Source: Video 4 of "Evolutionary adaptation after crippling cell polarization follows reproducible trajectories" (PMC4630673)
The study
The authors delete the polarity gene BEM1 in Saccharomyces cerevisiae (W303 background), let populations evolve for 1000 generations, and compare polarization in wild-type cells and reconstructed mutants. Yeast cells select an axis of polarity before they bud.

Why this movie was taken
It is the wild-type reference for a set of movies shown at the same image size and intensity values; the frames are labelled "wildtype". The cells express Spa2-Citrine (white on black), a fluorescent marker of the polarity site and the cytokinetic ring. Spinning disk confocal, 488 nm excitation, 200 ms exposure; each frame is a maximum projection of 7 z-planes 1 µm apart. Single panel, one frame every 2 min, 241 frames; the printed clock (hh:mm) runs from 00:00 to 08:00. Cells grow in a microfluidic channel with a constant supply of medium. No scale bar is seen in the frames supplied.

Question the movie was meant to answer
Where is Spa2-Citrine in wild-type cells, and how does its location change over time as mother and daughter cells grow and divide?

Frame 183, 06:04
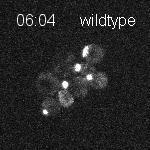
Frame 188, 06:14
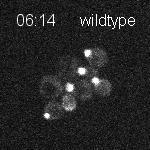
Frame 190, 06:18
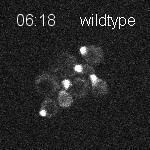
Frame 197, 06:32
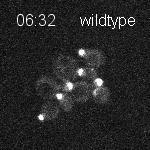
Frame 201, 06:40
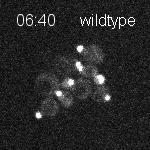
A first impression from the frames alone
Cells of very different ages commit to budding within one hour of clock time. Seen: after hours of failed patches, lasting single foci arise in the round cell (05:36-05:38), the upper daughter and lowest daughter (both starting at 06:02), the lower mother's newest daughter (06:20-06:22) and the upper mother's first new daughter (06:36-06:38). Waiting times from birth or movie start differ widely (about 6 h, 2.5 h and 40 min), yet the commitments converge on the same clock window. Known: Start is normally set by each cell's own size and nutrients. Inference: a shared factor, such as recovery from loading or light stress or a change in medium, may have released a common G1 block. That would affect use of this movie as a timing reference. Coincidence is possible with so few cells.

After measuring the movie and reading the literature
Daughter yeast cells start budding together after delay
In one wild-type yeast field, five of five tracked unbudded cells that were not yet mothers began budding within about an hour despite waits of 42 to about 350 minutes, as if a shared early slowdown had eased, although the two mothers had budded earlier and the cause is untested.

The decisive test, another wild-type field from the same run, cannot be made: none is supplied. Onsets were scored once by eye, and the automatic trace confirmed only one cleanly.

With that limit, the clustering is there. Five of five tracked non-mother cells placed lasting Spa2 foci that became buds between 05:36 and 06:38: the round cell, the lowest and upper daughters, and one new daughter of each mother. From the splitting of the cytokinetic ring they had waited about 350 min (both founding daughters), 152 min and 42 min. The round cell, whose birth is not seen, waited at least 336 min.

A daughter normally waits in G1 until it has grown enough. Here the four daughters with a known birth started at similar diameters, 13 to 14.4 px, yet the latest born waited least. The youngest budded at about 16 px; all four other cells had passed that size 1.5 to 5.5 hours before they budded. Volume growth rose after about three and a half hours in two of three founders and was unchanged in the third. An earlier fit gave different growth curves, so sizes carry a 1-2 px uncertainty. The background also turned upward near frame 104, but in Video 8 such a rise goes with slowing, so it identifies no cause.

A single release from a common G1 block is contradicted. Three of nine scored onsets, all in mothers, come earlier: before 02:00, at 03:04 and at 04:04. I infer a graded easing that reached mothers first, at about 55%. Its cause, and whether it acted at Start, are untested. Chance remains possible: the simulated P of about 0.01 for the three founders was computed after seeing them.

The mutant movies are weak controls, viewed but not scored. Videos 6 and 7 bud from the start and Video 5 by about 02:40, but Video 7 also holds a founder without a visible bud until about 4 h.

Figure 4, the only figure of this experiment, averages mothers alone, about 76 min from division to bud, with no clock-time plot; the legend says daughters spend longer in G1. The nearest paper I opened shows mothers dividing while daughters arrest in low metal and resume later. What is left as new is one unexplained field, whose first hours look unsuitable as a timing reference. Cell volume and Whi5 in other positions would decide.

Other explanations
1. One fixed critical size: about 10%. For: founders grew slowly and UD steadily. Against: 4 of 4 cells passed LMd1's budding size 1.5-5.5 h before budding. A varying threshold, or normal cell-to-cell scatter in size with a 1-2 px fitting error, is not excluded, least of all for UMd1.
2. Coincidence plus ordinary cycling: about 20%. For: focus-to-ring takes about 106-120 min, so many onsets must fall in any hour; the two youngest could hardly fall elsewhere. Against: uniform-time simulation P about 0.01 (three founders in 28 min) and 0.002 (five in 60 min), a check, both post hoc with a crude null that ignores relatedness.
3. Light stress with adaptation: about 12%. For: dense 488 nm exposure. Against: dose accumulated while growth rose in 2 of 3 founders; Videos 6 and 7 bud from the start and Video 5 by about 02:40 under stated identical conditions, but these are mutants and so a weak control.
4. Display, focus or splicing artefact producing the foci: under 1%; they become buds.

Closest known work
Nearest, opened: PMC3658268. After transfer to low zinc, iron or copper, mothers keep dividing every 120-150 min while daughters arrest in G1, dependent on Whi5; both resume in rich medium. Same: mothers bud while daughters wait, then daughters resume. Differs: deliberate shift and many cells there; none known here, and these daughters keep growing slowly. Left as new: only an unprovoked, unexplained instance in one field of five non-mother cells.
PMC6467244 (opened): stress lowers chaperone availability and nuclear Cln3 and delays Start; critical size depends on growth rate. Same: shared stress can lengthen G1. Differs: no clustered recovery in the passages read.
PMC7718758 (opened): growth harm follows cumulative light dose; cells were left at least one division time to adapt after chip loading. Differs: no clustered budding in the passages read.
PMC2756959 (abstract only): size control makes G1 longer in smaller daughters; here waits differed at similar birth size.
PMC5496861 (abstract only): Cip1 delays G1 in stress.

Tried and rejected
Full growth arrest until frame 105, suggested by the gradient fit, was dropped after the half-maximum fit showed slow growth. The automatic focus trace was unusable for UD and UMd1 and only supportive for R and LD. Foreground area depends on brightness and is support only. I first put LMd1's birth at frame 157; the ring splits at 170. My first report said LM's unbudded interval fell to nearly zero; the focus at 170 may be ring remnant and a bud is visible only near frame 190, so this is now about 40 min. Five searches found no report of spontaneous clustered budding after chip loading.
Tests needed but not possible here: other wild-type positions, blind scoring by a second person, Whi5, brightfield volume, medium and light logs. Not done: systematic onset scoring in the mutant movies.

